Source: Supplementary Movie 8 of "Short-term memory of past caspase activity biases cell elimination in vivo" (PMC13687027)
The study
The authors film the notum, the single-layer epithelium of the back of the thorax, in living Drosophila pupae, and ask what decides whether a cell with active effector caspases dies or survives. Dying cells are extruded from the epithelium.

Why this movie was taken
A midline region of a pupa about 16-18 h after pupal formation expresses, under pnr-Gal4, optoDronc (a caspase-9 activated by blue light) and GC3Ai (green, a stable sensor whose brightness reflects accumulated effector caspase activity). E-cad::mKate (magenta) marks cell outlines. One mild blue-light exposure at time 0 both images GC3Ai and activates optoDronc. The top panel is a still of both channels at t0; the bottom panel is the time course, with both channels at 0 min and outlines later. Red dots are added by the authors to mark dying cells. Images are local z-projections; anterior left, posterior right. The clock runs 0 to 90 min, probably 5 min per frame. Scale bar 20 µm.

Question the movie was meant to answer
After the light pulse, which cells die, where and when, and is there any relation to their GC3Ai signal at time 0?

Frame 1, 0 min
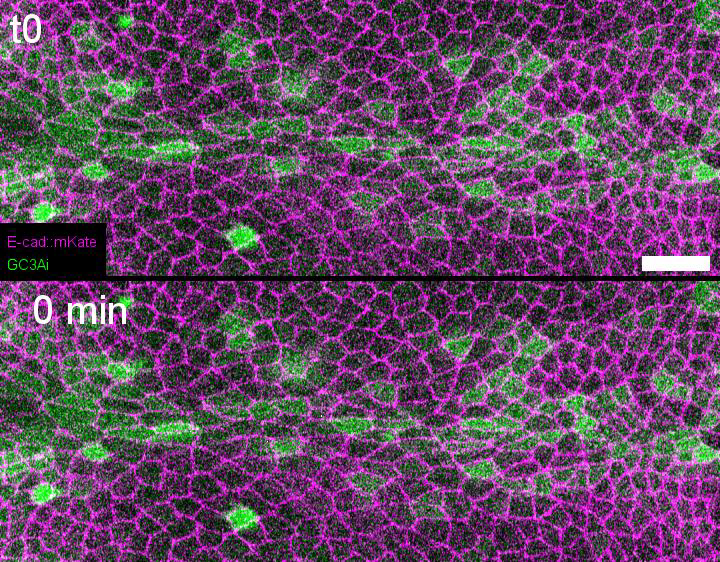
The notum is a single sheet of epithelial cells joined at their apices by E-cadherin junctions. At this pupal stage it normally loses some cells, especially near the midline: effector caspases become active, and the dying cell is squeezed out while its neighbours close the gap. Caspase activation does not always kill, however, and some cells survive it. Here, blue light clusters optoDronc, which should cleave and activate effector caspases across the pnr domain. Giving many cells a similar mild push at once tests whether they differ in sensitivity, and whether past caspase activity predicts that difference.

At time 0 the sheet is intact, with continuous E-cad outlines and no cells marked as dying. Its caspase history is already uneven: GC3Ai is raised in many midline cells, several stretched along the anterior-posterior axis, and in a patch of smaller posterior cells, while most lateral cells are dim. A few isolated cells are far brighter, yet some keep a broad apical area, so high signal does not yet mean extrusion. Because GC3Ai is stable and the pulse has only just begun, this pattern probably records earlier activity, including any leak from optoDronc in the dark, though uneven reporter expression could contribute.

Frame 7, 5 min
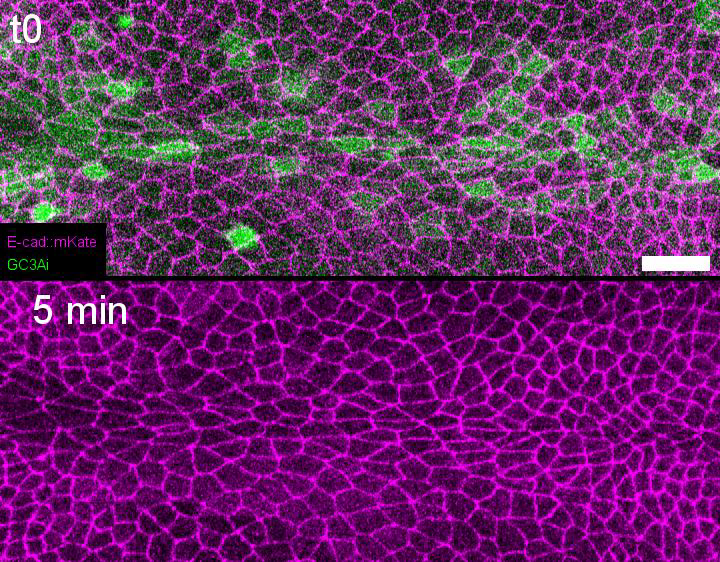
Five minutes after the pulse, no cell has visibly committed to extrusion. E-cad outlines still form a closed mesh, the midline cells remain stretched along the anterior-posterior axis, and no cell carries a death mark or sits at the centre of a closing rosette. GC3Ai is no longer displayed, so its absence does not mean that caspase activity has fallen, and the time 0 map remains the only reference for each cell's history.

A delay is expected. Clustered optoDronc must first cleave effector caspases, probably against buffering by inhibitors such as DIAP1, and these must then cut enough substrates to change cell shape. In other work on this tissue, effector caspases start apical constriction by removing an apical microtubule mesh, junctional E-cad rises rather than falls, and one extrusion lasts about 30 min (PMC9233712). Cells could therefore already differ in caspase activity while their junctions look alike, but outlines alone cannot show this.

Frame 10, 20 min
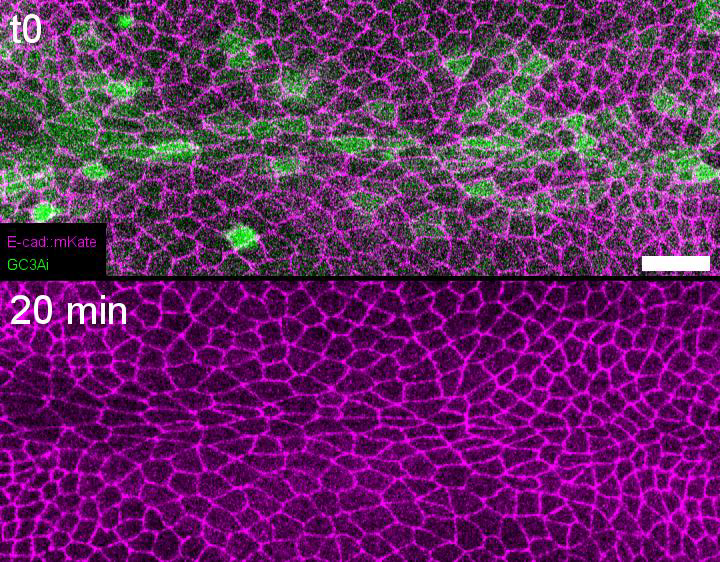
The first cells now appear to be committing to extrusion. Near the midline, in the anterior half of the field, one cell that kept a broad apex of about 42 µm² at 5 and 10 min has shrunk by 20 min to a small ring of less than half that area, with neighbouring junctions converging on it. A small anterior cell on the other side of the midline has also shrunk steadily, from about 23 µm² at 5 min to 12 µm². Neither has a death mark yet, and neither has closed.

In other work on this tissue, effector caspases begin this constriction by disassembling apical microtubules, and myosin accumulates in the dying cell and its neighbours only in the last 10 min (PMC9233712), so the early shrinkage here is probably a loss of internal support before contraction. The E-cad mesh stays closed. Both cells lie in areas of raised GC3Ai at time 0, which fits sensitisation by earlier activity, but two cells are weak evidence, and either could have been dying already.

Most other cells, including many with raised GC3Ai, keep broad apices, so the pulse has not triggered synchronous death.

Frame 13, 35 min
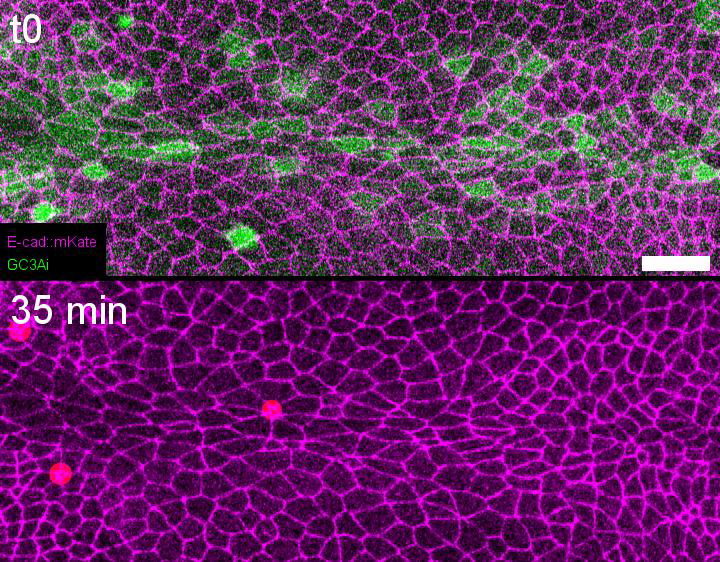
The first cells are now being lost, one at a time rather than as a wave. The midline cell seen as a small ring at 20 min has closed to a junctional point and is marked at 35 min, which confirms the earlier reading that it was committed. Its final closure took about 15 min, slower than its earlier shrinkage. Neighbouring junctions now meet beneath the mark and the E-cad mesh stays continuous, so neighbours have probably sealed the gap. The small anterior cell that was shrinking by 20 min closed first and was marked by 30 min, so marks appear at about the time the apex disappears.

One more anterior cell, across the midline and partly under the time label, was also marked by 30 min. All three lie in or beside GC3Ai-raised regions. The small anterior cell, however, directly adjoins a far brighter cell that keeps its full apex. This is compatible with sensitisation by past caspase activity, though three deaths are few. Many GC3Ai-positive cells, including the posterior patch, remain unmarked, so prior signal does not dictate prompt death.

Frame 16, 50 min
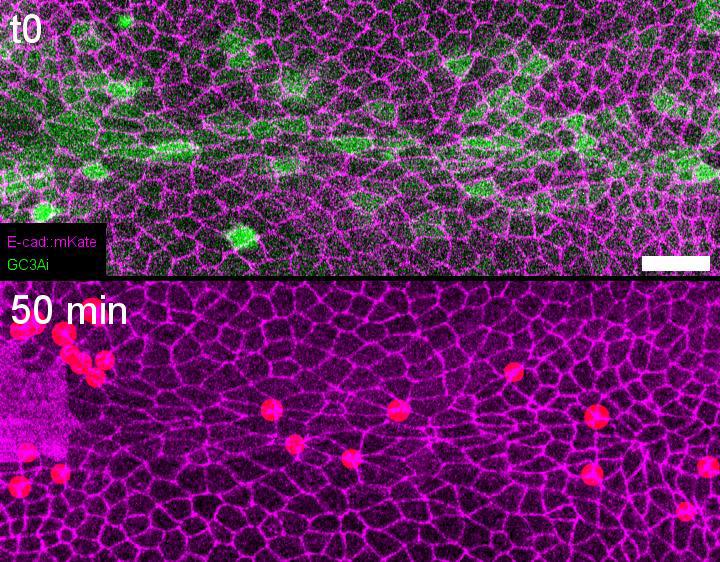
Cell loss has accelerated from single cells to many at once. Cumulative marks rise from three to about 20 in 15 min, with most of the increase in the last 10. Because each cell is marked at about the time its apex closes, these cells began constricting earlier; several were already shrinking at 25-40 min. Cells probably cross a lethal threshold at different delays after a shared push, as effector caspases outpace their inhibitors.

The deaths are also patchy. Several adjacent anterior cells are marked nearly together, where junctions were already crowded at 35 min, and others are lost along the midline and posteriorly. Most trace back into or beside regions of raised GC3Ai at time 0, while dim lateral cells largely survive. This strengthens the case for sensitisation, although uneven optoDronc expression could raise both signals. The match is imperfect: one posterior-lateral cell and one cell beside the midline die from dim areas, while the very bright isolated lateral cell keeps its full apex.

Elsewhere the E-cad mesh stays closed, but a failed projection hides cells at the anterior midline.

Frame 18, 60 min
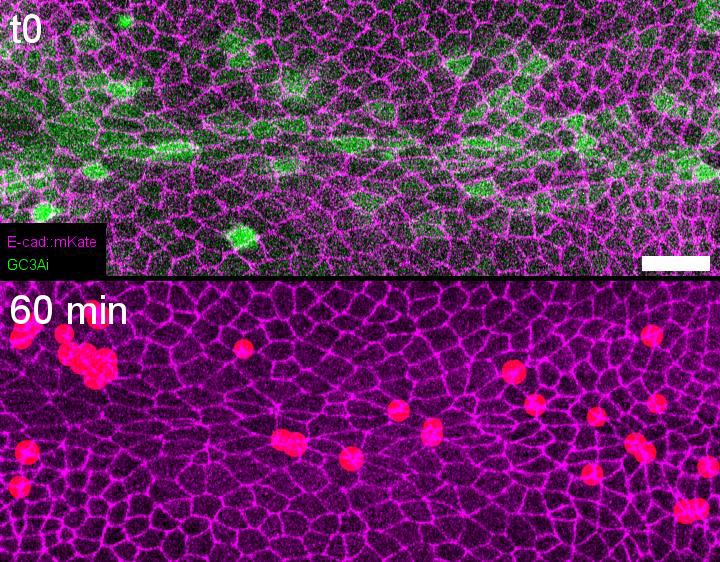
Cell loss is spreading posteriorly and remains clustered. Marks appear in several new posterior cells and thicken the anterior-lateral cluster, most by 55 min, with about three additions at 60 min. The most sensitive cells may be running out, but one slower step does not prove it. Adjacent deaths could reflect shared caspase history or uneven optoDronc.

The first three marks have gone. Each mark is drawn for a fixed period of about 25 min, so its loss is not a biological event; the outlines beneath had closed by the time those cells were marked.

Most new deaths lie in or beside GC3Ai-raised regions, including a pair of cells at the midline. Other dying cells are only moderate or dim: a lateral cell lies just beside an isolated raised patch, and two neighbouring posterior-lateral cells, one newly marked, come from a dim area. The recovered anterior midline shows many broad, unmarked apices in a GC3Ai-raised region, and the brightest lateral cell keeps its apex. Past activity therefore appears to raise risk without fixing fate.

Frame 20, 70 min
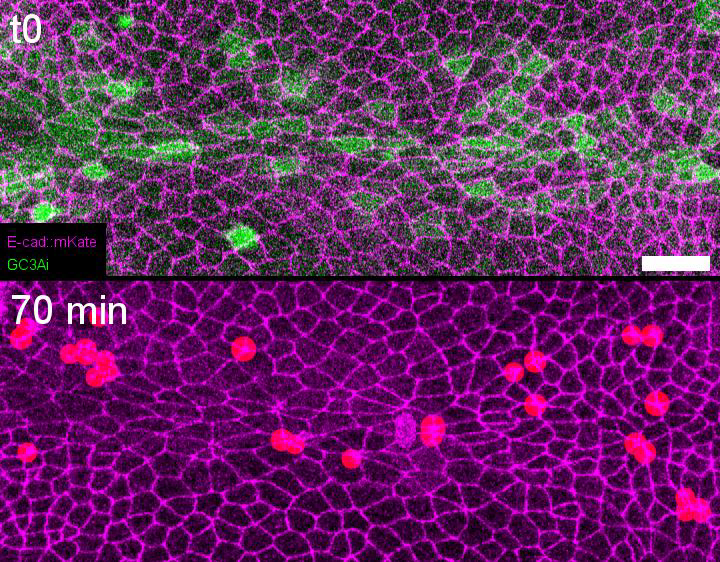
Deaths are now slowing. Only about three or four cells gain marks in 10 min, nearly all in the posterior half, against more than fifteen in the ten minutes to 55 min. The disappearance of older marks adds nothing, since each is drawn for only about 25 min. Beside the midline, where a mark has just expired, neighbours still converge on a star-shaped junction with no open hole, so they have probably stretched in to replace that cell. The slowdown supports depletion of the most sensitive cells, though a fading effect of the single pulse would look similar.

One new death lies in the posterior GC3Ai-raised patch, beside an already marked cell. Two others adjoin earlier deaths in dim posterior-lateral areas, so low past activity does not prevent death.

The marks also miss an event. On the anterior side of the midline, two adjacent unmarked cells have shrunk together to about 16 µm² each at 65 min, from roughly 40-55 µm² at 5 min, and neighbours now form a rosette around them. Both were dim for GC3Ai at time 0.

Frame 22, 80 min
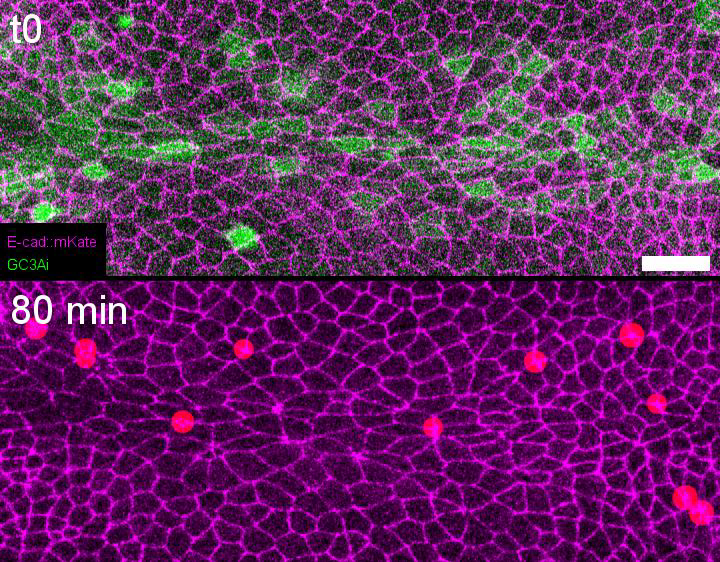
New deaths are now rare: one cell is marked by 75 min at the anterior midline and another by 80 min inside the anterior-lateral cluster. Displayed marks fall by about half only because older ones expire. Where they have vanished along the midline, E-cad junctions meet in compact star-shaped vertices with no open hole, so neighbours have probably stretched in to take over the lost apical area. The anterior-lateral cluster keeps short, crowded junctions. Several adjacent losses there probably take longer to tidy into ordinary contacts.

The midline death traces back onto or beside the bright, elongated GC3Ai cells at time 0. It narrowed slowly, becoming a thin sliver by about 60-65 min before closing. A cell from a region of high past activity can therefore also die late, so late deaths are not confined to dim areas. Many midline cells survive unmarked, and the brightest lateral cell still keeps its apex.

The unmarked pair beside the anterior midline is now reduced to tiny profiles at the centre of its rosette, so extrusion continues there without a mark.

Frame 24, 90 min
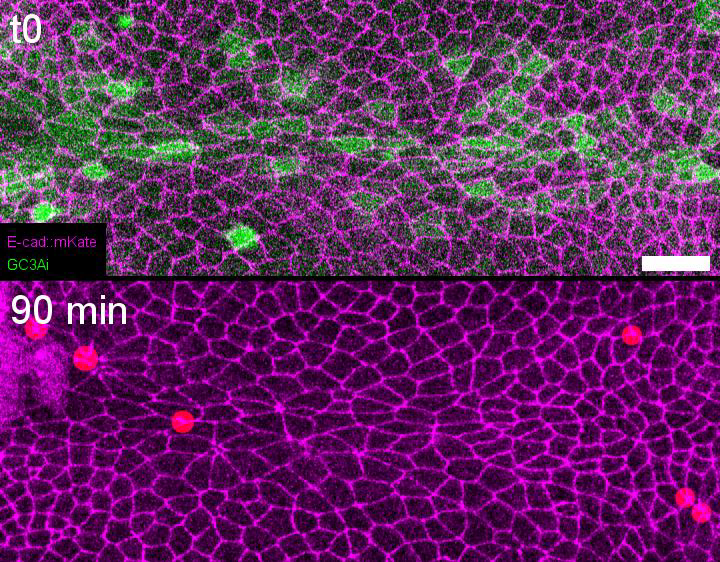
The burst of deaths has ended in the visible epithelium: no further cell is marked after 80 min. Displayed marks fall to six, but only because older ones expire. Extrusion has not stopped completely. Beside the anterior midline, the last remnant of the unmarked, GC3Ai-dim pair closes to a compact E-cad vertex by 90 min, with neighbours drawn into a rosette. Neighbours also stretch radially toward the anterior-lateral cluster, probably pulled in by several adjacent losses. A failed projection hides some anterior midline cells, so deaths there cannot be excluded.

The quiet spell fits exhaustion of the most sensitive cells, or inhibitors and caspase turnover containing a fading pulse. Over the whole period, about one in eight cells in the brightest GC3Ai quarter was marked, against about one in a hundred in the dimmer half. Yet most bright cells survive, and the brightest lateral cell keeps its apex, at about 30 µm², to the end. Past caspase activity therefore biases who dies without deciding it. Uneven optoDronc expression could contribute, and without a matched unlit pupa, normal midline deaths cannot be separated from induced ones.

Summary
The notum is an E-cadherin-joined cell sheet that loses cells without opening. A dying cell shrinks its apex, and its neighbours stretch in to seal its place. At time 0 the sheet was intact, but accumulated caspase activity (GC3Ai) was uneven, raised in many midline cells and in a posterior patch. The light pulse, which should activate effector caspases through optoDronc, caused no immediate extrusion. Two anterior cells were visibly shrinking by 20 min and had closed and been marked by 30-35 min. Marks appear at about the time the apex closes. About 37 cells were marked in all, nearly half of them first at 50 or 55 min, clustered anterior-laterally and scattered along the midline and posteriorly. New marks then fell to one or two per 5 min by 65-80 min, and none appeared later. Each mark is drawn for about 25 min, so its disappearance has no biological meaning. Two adjacent unmarked cells beside the anterior midline also shrank and closed by 90 min, so the marks are not a complete list. E-cad junctions closed into star-shaped vertices wherever the sheet could be followed. The staggered losses probably reflect cells crossing a lethal caspase threshold at different times.

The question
The movie answers this partly. Where and when are clear: cells were first marked at 30-80 min, mostly 40-60 min, in the anterior-lateral cluster, along the midline and in posterior groups. Dying cells traced back to time 0 came mainly from GC3Ai-raised areas: about one in eight cells of the brightest quarter was marked (19 of 151), against about one in a hundred of the dimmer half (3 of 300). The link weakens when the same positions are displaced by one to a few cell widths, most clearly by larger shifts. Dying cells were not reliably brighter than their own neighbours, so the movie shows a link at the scale of small regions better than of single cells. GC3Ai level did not predict how early a cell died. Past activity therefore raises risk without deciding fate: most bright cells survived, and some dim cells, including the unmarked pair, were lost. Failed projections and possibly uneven optoDronc limit causal claims. In another movie of the study (Supplementary Movie 3, about 20 h), an unlit notum also lost midline cells, with up to about 11 marks at once against about 15 in the lit one, but it is not a matched control for this pupa.

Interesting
First, adjacent cells died close together, in the anterior-lateral cluster and in posterior pairs, and the unmarked dim pair collapsed side by side. In other work, dying cells activate the survival signal ERK in their neighbours (PMC10323232). Here the shared push may have outrun that protection. The clustering is clear, its cause uncertain. An ERK sensor and spatial statistics corrected for GC3Ai and optoDronc levels would test this.

Second, a star-shaped vertex remained at 90 min near the midline cell marked by 35 min. Sealing may therefore be faster than the junction exchange that restores ordinary contacts. I am moderately confident. Tracking vertices with labelled myosin and cutting their junctions by laser would test whether tension holds them.

Third, the brightest lateral cell survived: its outline can be followed to 90 min with an apex of about 30 µm². A very bright anterior cell, touching one of the first cells to die, also kept its apex. Such cells could have strong caspase inhibition, little optoDronc or a different identity, or GC3Ai could be overexpressed there. I am confident that these two kept their apices and unsure why. A GC3Ai-independent caspase reporter, optoDronc quantification and identity markers would separate these.

